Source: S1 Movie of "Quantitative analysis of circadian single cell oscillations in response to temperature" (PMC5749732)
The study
The authors image bioluminescence from single cultured mouse cells (ear fibroblasts and dispersed neurons of the suprachiasmatic nuclei) for many days, before, during and after repeated temperature cycles, and measure period, phase and amplitude of each cell's circadian rhythm.

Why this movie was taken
It is the fibroblast recording for the T20 cycle, six repeats of 10 h at 33°C and 10 h at 37°C, with constant 37°C before and after. Primary ear fibroblasts from PER2::LUC mice, whose light output reports the clock protein PER2, were mixed about 1:20 with non-luminescent C57Bl/6 wild-type fibroblasts and grown to confluence, so most cells present are not visible. Serum was lowered to 3% to limit division and movement. Signal is luciferase light (shown green), 10x objective, intensified CCD camera, 30 min exposures. Single panel; recording time in days top right (0.021 to 11.550), culture temperature bottom right. No scale bar.

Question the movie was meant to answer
How does the PER2::LUC signal of individual fibroblasts behave over time before, during and after the temperature cycles?

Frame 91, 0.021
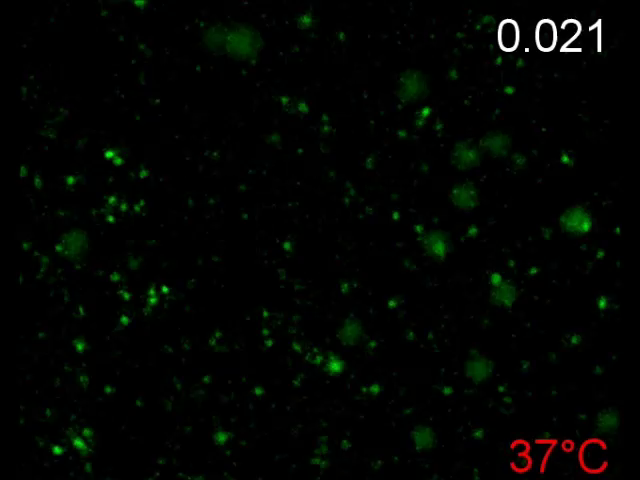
Each fibroblast here runs its own circadian clock: CLOCK and BMAL1 switch on the *Per* and *Cry* genes, and PER and CRY proteins build up, enter the nucleus, repress their own transcription and are then degraded, a loop of roughly 24 h. Luciferase is fused to PER2, so each cell's light tracks the amount of PER2 protein. Only about one cell in twenty carries the reporter, so the dark spaces are probably filled by confluent wild-type neighbours, and single luminous cells can be told apart. In other cultures, PER2::LUC fibroblasts oscillate independently, with no coupling detected (PMC3315561), so without a shared cue their phases drift apart. The experiment asks whether a 20 h temperature cycle, shorter than the clock's own period, can pull these oscillators into step, and what persists once it stops.

Now the culture is at constant 37°C, in the first half-hour exposure, before any cycle. PER2::LUC differs widely among sources: some compact ones glow strongly while many are barely detectable. That could reflect different clock phases, but also differences in expression level or cell size. The larger, dim, rounded patches may be spread or out-of-focus cells, or brief camera flashes rather than cells. One frame cannot reveal phase; if the clocks are running, individual cells should brighten and fade over the coming day.

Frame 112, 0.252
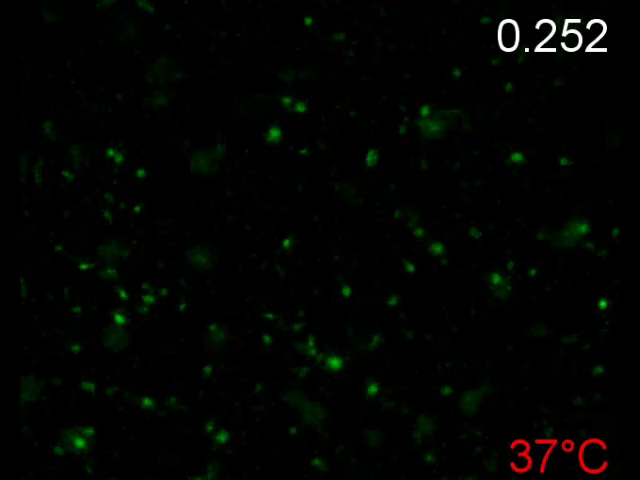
Over these five and a half hours at constant 37°C, PER2::LUC falls in most fibroblasts at once. About four-fifths of the brightest cells dim, typically to some 60% of their starting light, and the number of detectable compact sources roughly halves. A shared fall so early fits clocks reset together by the medium change and handling, with PER2 degradation now outpacing synthesis. It does not prove it: luciferase output in cultured cells can also take up to a day to settle after luciferin is added (PMC5117186), and part of the loss among the faintest points may be weak-signal noise.

A minority goes the other way. One cell in the upper middle and another at the upper right nearly triple their light, and the bright cell at the right edge holds steady. Opposite trends between neighbours mean that clocks at different phases are probably already present, though a quarter of a cycle cannot establish a rhythm.

The broad patches come and go within a few hours, too abruptly for PER2 turnover, so their dimming should not be read as falling PER2.

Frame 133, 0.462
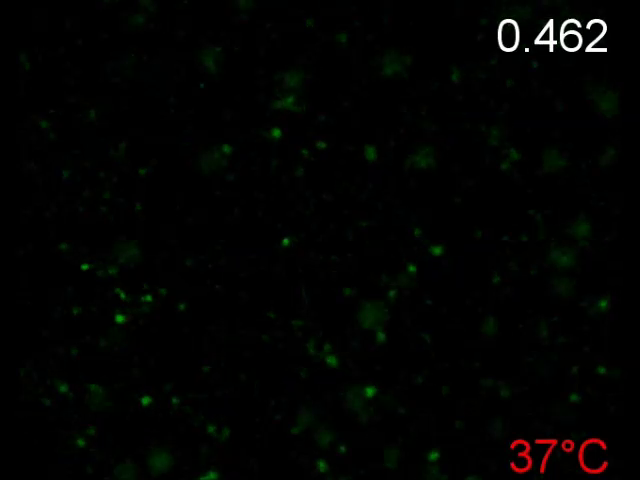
Over these five hours at constant 37°C, the common fall in PER2::LUC deepens: about four-fifths of the compact cells dim again, many to a third of their light or less. The bright cells at the lower left, lower centre and right edge each lose about half while keeping their positions, as expected if PER2 degradation outpaces synthesis. Decline is not universal: a few cells in the left-hand cluster hold much of their light, and one low and right of centre stays nearly steady, so phases or amplitudes probably still differ.

Partial alignment could come from the medium change and handling before recording, which are known to reset fibroblast clocks. A culture-wide fall in luciferin or light output would look similar; recovery over the next half day would favour the clock.

Diffuse patches again appear within an hour or so, including one near the centre late in the interval, too abruptly for a PER2 rhythm.

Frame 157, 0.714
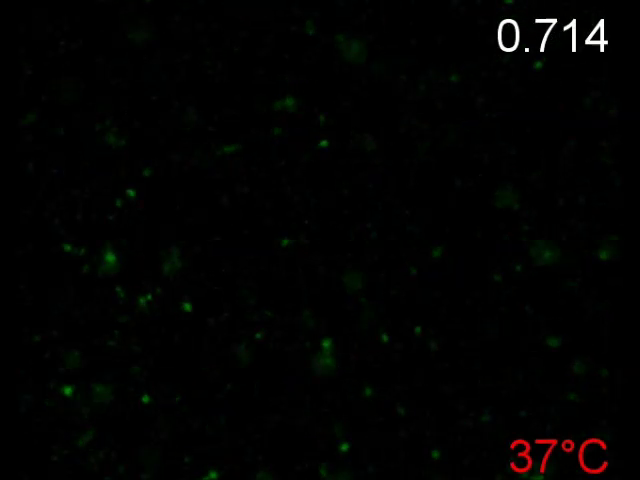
The fall in PER2::LUC continues in most fibroblasts, but a minority has begun to rise, so the population is probably near a shared low point with some clocks already past it. The compact pair right of centre dims steadily without moving, as does the cell in the upper middle, and the upper right becomes almost dark. This fits PER2 degradation outpacing synthesis while PER and CRY still repress *Per2* transcription.

Meanwhile, several cells on the left gain light from about 0.6 days, including one beside the left-hand cluster, whose former brightest member has faded. A few near the lower centre and one at the upper right also brighten. Such opposite trends at constant 37°C show that a culture-wide loss of luciferin cannot be the whole explanation, though it may add to the dimming. These cells may be re-accumulating PER2 ahead of their neighbours, but a full cycle is needed to confirm it.

Broad patches still come and go within hours, including one beside a steady lower-left cell, so they remain poor clock readouts.

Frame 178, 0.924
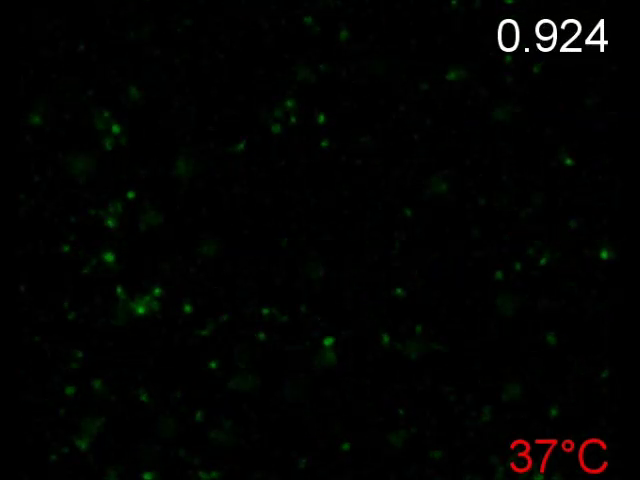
PER2::LUC is now rising in more fibroblasts than before, so the shared low point is passing and the clocks that turned early are being joined by others; about half as many again are detectable as at 0.714. One cell in the upper right, undetectable at 0.714, emerges around 0.8 days and brightens steadily in place. The right-edge cell and the left-hand cluster also gain light over several hours. This recovery at constant 37°C, without fresh medium, favours renewed *Per2* transcription as PER–CRY repression lifts, over simple luciferin decline. The phases still differ: lower-left cells and one near the lower centre keep dimming, as if PER2 degradation still exceeds synthesis there.

At the upper left, upper middle and right, several compact cells emerge where only diffuse light was visible, probably as their PER2 climbs past the detection limit. Elsewhere, patches appear and fade within a few hours without leaving a cell behind; those are not clock readouts.

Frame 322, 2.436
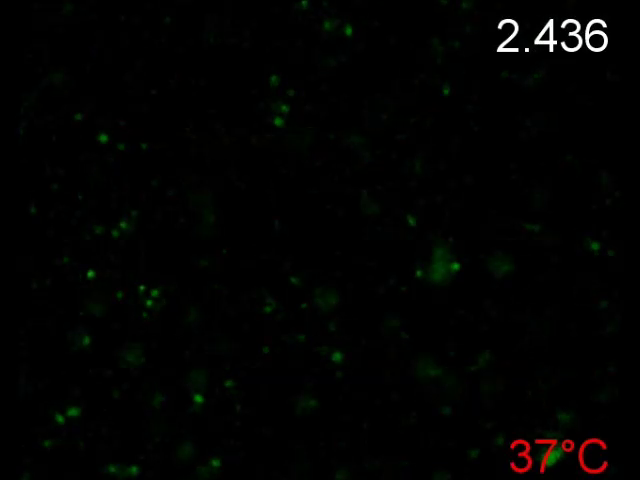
The fibroblasts now behave as daily oscillators at constant 37°C, and the population itself still swings, though less each time. PER2::LUC reaches a clear shared high near 1.15, fades to a shallow low between about 1.6 and 2.0, and returns to a weaker, broader high near 2.25, roughly 27 h after the first. Individual peaks scatter more as well: half fall within about 8 h around the first high but spread over some 13 h around the second. In other cultures, a population rhythm set by medium change decays this way because undamped single cells drift apart (PMC3315561).

The lower-left cluster shows the cycle locally: it is bright until about 1.3, weak near 1.6, strong again at 2.0 to 2.3 and then eases. A cell in the upper middle climbs through 1.9 and stays bright. These recoveries suggest PER2 rebuilding as PER–CRY repression lifts, and without fresh medium they argue against substrate loss as the main driver. An elongated cell left of the upper middle is bright while the cluster is low, then fades by 2.1 as the cluster brightens, the opposite timing expected from weakly coupled clocks.

A broad patch right of centre intensifies within about three hours by 2.436, too fast to count as clock output.

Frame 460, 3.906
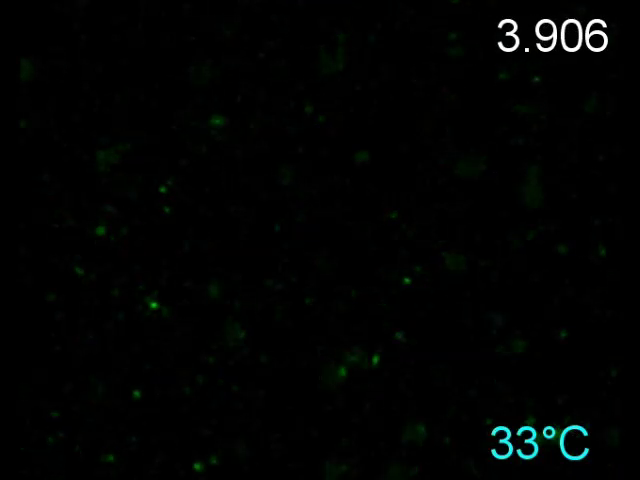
The fibroblasts reach the first cool phase with their clocks scattered. The population high near 3.3 is weaker than the one near 2.25, and total light is at a low just before cooling. Over the last day at 37°C, PER2::LUC peaks in different cells at different times. A lower-centre pair is bright near 3.0 to 3.2 and then fades, an upper-middle cell peaks around 3.2 to 3.3 and is dim by about 3.65, and a lower-left cell peaks near 3.4 to 3.5 before weakening. Others, including one left of centre and an elongated one near the lower centre, are bright by 3.8. With no shared cue and weak coupling, each cell follows its own PER2 accumulation and degradation. Fewer cells are strong now than at 2.436; loss of synchrony alone could lower the shared peak, though damping or substrate loss may add.

The drop to 33°C comes only with this last exposure, and the brightest compact cells carry through it. Phase shifting would need longer to show. In other work, temperature reaches mammalian clocks through HSF1 and cold-inducible RNA-binding proteins (PMC12341955). Cooling also alters luciferase activity directly, so an immediate shared change in light would not by itself show entrainment.

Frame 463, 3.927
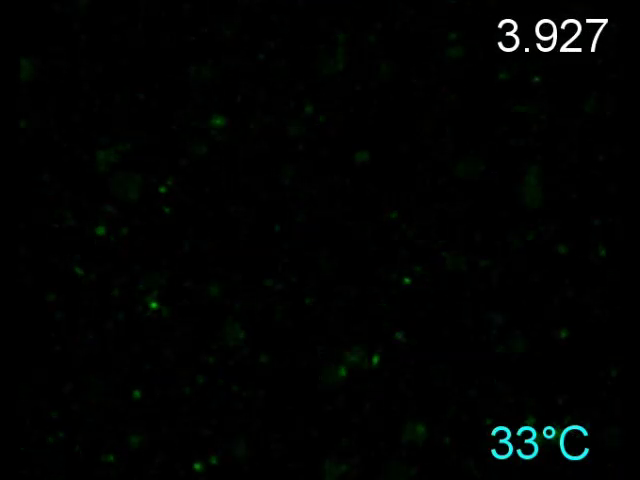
The fibroblast clocks show no visible response over the first half hour at 33°C. PER2::LUC in the compact cells, including the bright lower-left cell, the lower-centre pair and the one right of centre, stays in place at nearly the same level. That is expected: half an hour is only about 2% of a circadian cycle, and PER2 made or degraded in that time would barely change a cell's total. A direct effect of cooling on luciferase cannot be excluded yet, because even brief flashes in this movie are spread over several hours and a sudden step would appear only as a gentle slope. The steady light says nothing yet about whether the cells' phases are shifting.

Only the diffuse patches differ: two right of centre weaken, while another appears beside compact cells on the left. Such opposite changes between consecutive exposures are not a shared temperature effect or clock-driven PER2 turnover.

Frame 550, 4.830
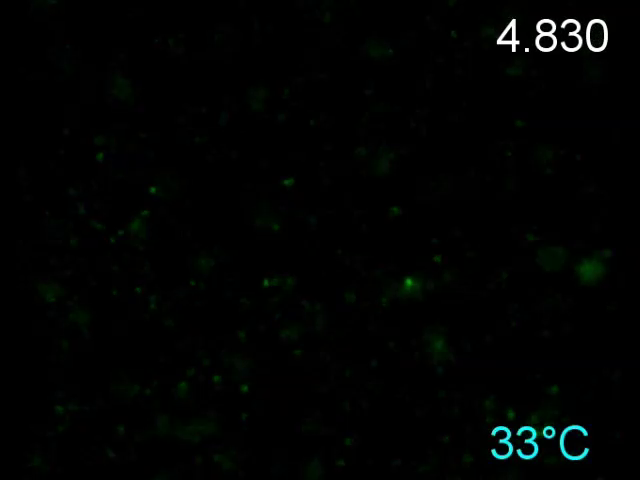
The fibroblasts' PER2 rhythms now rise and fall much more together, during the first full temperature cycle. PER2::LUC begins to strengthen in scattered compact cells within a few hours of cooling, builds through the rest of the cool phase until about twice as many cells are visible, is highest at about 4.39 to 4.54, early in the warm phase, and is low in most by 4.830, back at 33°C. The fall begins at constant 37°C and is steepest about two hours before cooling, so an instant effect of cold on luciferase cannot explain it. PER2 synthesis probably exceeds degradation across many cells at once, then falls behind.

Alignment is incomplete: half of the individual peaks still span about 8 h, two neighbours near the lower centre brighten hours apart, a row on the left peaks later, and one cell right of centre is bright at 4.830 while most are dim. One wave cannot separate true phase shifting from a delayed, temperature-driven PER2 response; the free run afterwards can. This strong wave also makes substrate loss an unlikely reason for the weak light just before the cycle.

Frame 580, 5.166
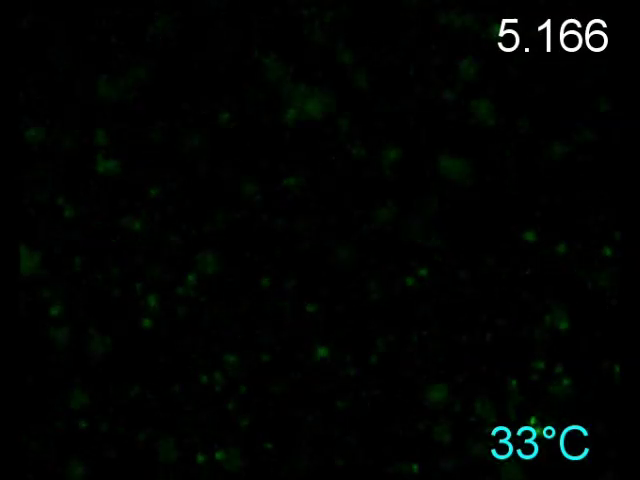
The fibroblasts pass through a shared PER2 low and begin a second common rise, all at 33°C. PER2::LUC is weak in most compact cells around 4.95 to 5.0. It then builds over several hours in a lower-centre cell, in cells near the lower right and, from about 5.1, in one toward the right edge; about twice as many cells are visible by 5.166 as at the low. PER2 synthesis has probably overtaken degradation again while temperature is constant. This rise starts about five to six hours into the cool phase, later than the first, which began within a few hours of cooling, so the clocks' timing relative to temperature is probably still being adjusted. Shifted clocks and a repeated, temperature-driven PER2 response still look alike.

Cells that peaked late now decline: the bright one right of centre fades steadily and is dim by 5.166, while the left-hand row is lost by about 4.95. They are still out of step with the majority.

Broad patches replace one another over a few hours, so I still exclude them as clock readouts.

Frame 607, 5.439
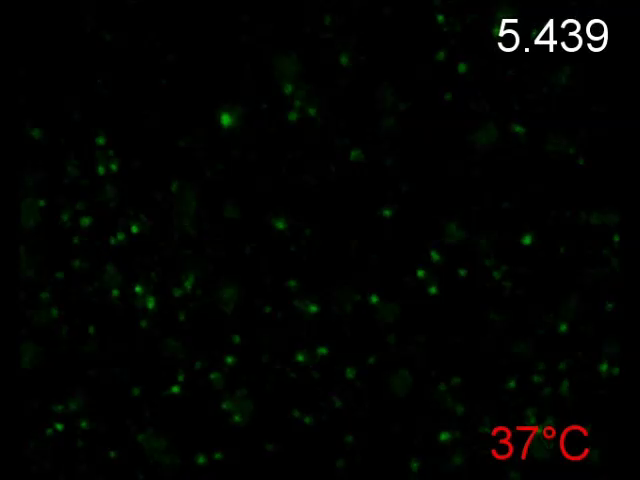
The fibroblasts carry the second shared PER2 rise through the switch to 37°C, and this wave is stronger than the first: about twice as many cells are visible by 5.439 as at 5.166, and total light is highest at about 5.42. PER2::LUC was already building at 33°C, so continued PER2 synthesis ahead of degradation probably underlies the rise. It is steepest within an hour or so of warming at about 5.23, however, and luciferase activity in cells is known to change directly with temperature (PMC5117186), so warmth may add to the signal; a sudden jump would be smoothed out in these images. An upper-middle cell goes from faint to among the brightest, and neighbours right of centre emerge in turn over several hours. The high early in the warm phase resembles the first wave, supporting alignment to the 20 h cycle, though a directly driven PER2 response remains possible.

Alignment is still incomplete: two cells toward the right edge fade while a brighter neighbour strengthens.

The upper-middle patch and a left-hand one resolve into compact cells as signal rises, so those two are probably groups of dim cells.

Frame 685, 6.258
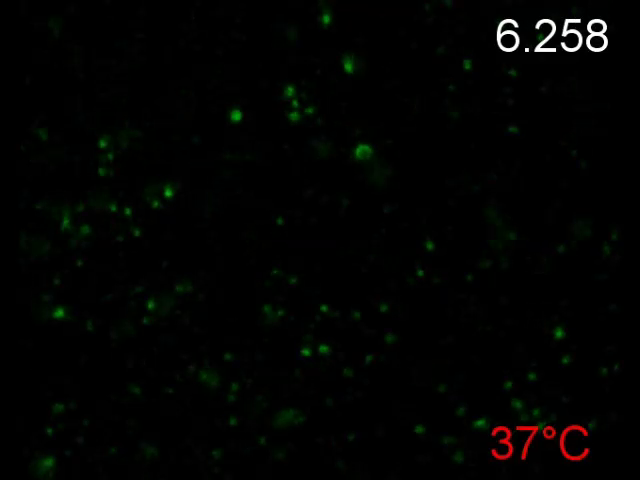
The fibroblasts complete a PER2 cycle in near unison, returning about 20 h later to much the same state. Half of the individual peaks in the wave near 5.4 fall within about 3.5 h, against some 8 h in the first wave. PER2::LUC is already fading at 5.586 and falls fastest about 1.5 h before the culture is cooled, so degradation probably overtakes synthesis ahead of the temperature step. The decline deepens at 33°C until almost every compact cell is lost by 5.838, a more uniform low than the one near 4.95. Phases are tightening, although a low point common to all cells could also be driven by temperature.

Recovery is only faint at 5.985, but the number of visible cells triples by the last exposures at 33°C and keeps growing to 6.258, after warming at about 6.11. The rise therefore starts before warmth; because it is steepest at the switch, a direct temperature contribution to PER2 or luciferase output may still add.

Individual cells still differ: the one toward the right edge stayed visible into cooling and is now dark, as a lagging clock might be. A left-hand trio disappears, returns as a blurred patch and then resolves again, so that patch is probably a dim cell group.

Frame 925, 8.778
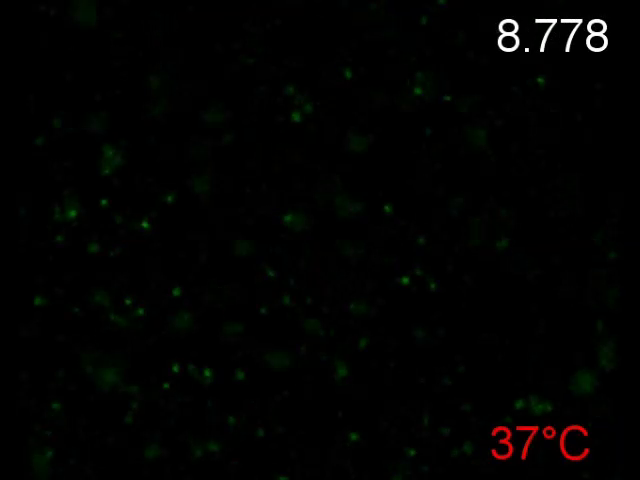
The fibroblasts now follow the temperature cycle with a repeatable rhythm, although their light becomes weaker overall. After the high near 6.3, PER2::LUC falls to a deep low near 6.74, peaks near 7.18, is lost again near 7.64 and peaks near 8.02, so three successive highs come 20 to 21 h apart, each 3.5 to 4.5 h after warming. In the latest cycle it is already building at 33°C by 7.770, is strong in many compact cells at 7.980 to 8.106, fades by 8.211, still at 37°C, almost vanishes by 8.547, then returns at 33°C and more clearly by 8.778. As both turns precede the temperature switches, PER2 synthesis and degradation probably shift in a timed sequence, rather than luciferase reacting instantly. Entrainment becomes more likely, but the coming free run must rule out a delayed driven response.

Some phase spread remains, with half of the peaks in each wave spanning 4 to 5 h: one upper-middle cell is still bright at 8.316 while most are fading, and has not recovered by 8.778. The lower peaks could reflect luciferin loss, reduced rhythm amplitude or fewer reporter cells.

A pair of broad patches right of centre appears at the common trough and fades without resolving, so dim cell groups cannot explain every patch.

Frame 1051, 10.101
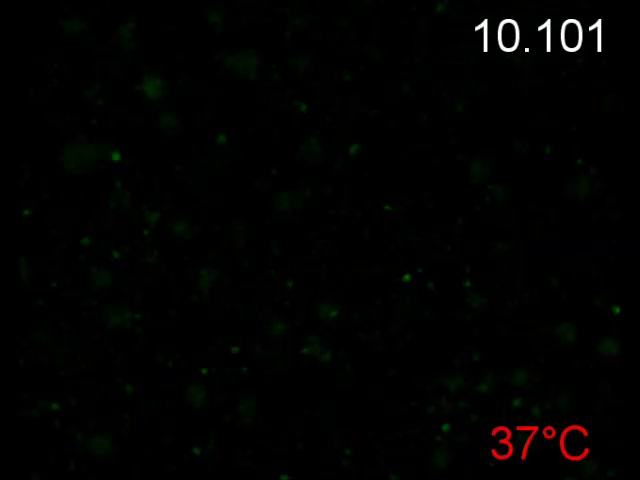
The fibroblasts carry their common rhythm on without a new temperature step: the culture reads 37°C throughout, yet PER2::LUC falls and returns. The last cycle's wave peaks near 8.86, about 2.5 h after the final warming, then declines with no cooling to drive it. Most compact cells are lost at about 9.3 to 9.4, reappear by 9.534, are strong at 9.744 to 9.870 and fade by 10.101. Several cells return in the same places, including a row at the lower left, so PER2 is probably rebuilding as PER–CRY repression lifts. A purely driven response should not fall and rise again without cooling or warming. This favours phases set by the cycle, although one wave could still be a delayed rebound. The two highs are about 23 h apart, already longer than the highs during the cycles.

Alignment remains incomplete. One lower-left cell glows through the common trough and goes dark as the others rise, nearly in antiphase, while an upper-left cell and one at the right edge stay bright as most decline, as later-phased or differently paced clocks might.

A left-hand patch resolves into four compact cells as signal rises, then fades, supporting a dim cell group there.

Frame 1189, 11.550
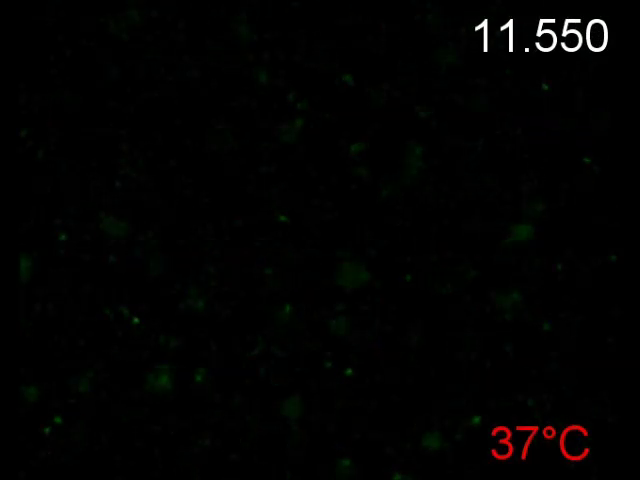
The fibroblasts complete a second shared PER2 wave without a temperature cue, so a single delayed rebound is now unlikely and self-sustained clocks aligned by the earlier cycle fit better. After a low between about 10.2 and 10.5, PER2::LUC strengthens in the left-hand cluster, lower-left cells and the pair right of centre, is strongest at about 10.75 to 10.88, then fades until most compact cells are lost by 11.2 to 11.3. This peak follows the last by about 25 h on the movie's clock, longer than the imposed cycle, as if the PER–CRY loop has returned to its own pace.

Phases are spreading: half of the individual peaks now span nearly 10 h, against about 6 h in the previous wave, and the shared peak is about half as strong. A lower-right cell peaks near 11.0 to 11.1, and one near the right edge emerges at 11.2 and persists to 11.550. Weak coupling and differing periods would produce this drift, and the faint signal may also reflect luciferin loss.

Broad patches stand out in this trough, many without resolving; they are probably mostly camera or weak-signal noise rather than cells.

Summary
Each PER2::LUC fibroblast runs its own clock: CLOCK and BMAL1 drive *Per* and *Cry*, and PER and CRY repress that drive until they are degraded. At constant 37°C most cells dim together from the first hours to a low near 0.69, perhaps after handling. Shared highs follow near 1.15, 2.27 and 3.3, each weaker, as clocks drift apart. Cooling at 3.9 gives no visible common jump, although a sudden one would be smoothed out. A stronger wave follows in the first cycle, high at 4.39 to 4.54, and each of the six cycles has one, with highs near 5.42, 6.3, 7.18, 8.02 and 8.86 and deep lows between. By the movie's own clock the temperature labels repeat every 21.2 h, and those of the 24 h companion movie about every 25 h, so the clock probably runs about 5% fast. After the last warming at 8.76, waves still peak near 9.83 and 10.86, about 23 and 25 h apart on this clock, while light weakens and phases spread. Most broad patches are short-lived flashes, not cells.

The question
The movie answers this largely for the population and partly for single cells. Before the cycles, individual signals rise and fall with increasingly scattered phases: half of the peaks span about 8 h near 1.15, then 11 to 13 h. During them this narrows to 8 h in the first wave and 3.5 to 5 h afterwards, with most cells brightening late in cooling and dimming before the next cooling (5.439, 5.838, 8.106, 8.547). Afterwards, common waves persist at 37°C while the spread widens to 6 and then nearly 10 h. This favours entrained clocks over a purely temperature-driven response. The steepest rises coincide with warming, so a direct effect on PER2 or luciferase may add to the waves. Single-cell periods and amplitudes remain uncertain: cells are hard to follow through troughs, images are blurred over a few hours, and late dimming may be luciferin loss or damping. Traces from many tracked cells are needed.

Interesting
1. The common wave appears within one cycle but tightens only in the second. Temperature may reset fibroblast clocks strongly, or directly drive PER2 at first. In rat fibroblasts, two temperature cycles sufficed to restart and entrain damped rhythms, while a single 12 h pulse did not (PMC3792033). I am fairly sure of the timing, but not the cause. Releasing cultures to 37°C after one, two or six cycles would show when a lasting phase shift is established.

2. About twice as many cells are visible at 6.258 as at 3.927, although the culture is older. Synchrony alone could do this, by making cells peak together, or temperature could raise each clock's amplitude or the luciferase output. I am unsure which. Comparing each tracked cell's peak and trough before and during cycling, with a constitutive luciferase control, would separate them.

3. The shared peak comes about 4.5 h after warming in cycles two to four, but only 3.5 and 2.5 h after it in the last two, and some cells stay bright as most decline (8.316, 10.101). The entrained phase may not yet have settled, and late cells may have longer intrinsic periods or not entrain at all. My confidence is moderate for the timing, low for cause. Relating each cell's pre-cycle period to its phase over more cycles would test this, with *Bmal1*-null cells as a control for driven PER2.

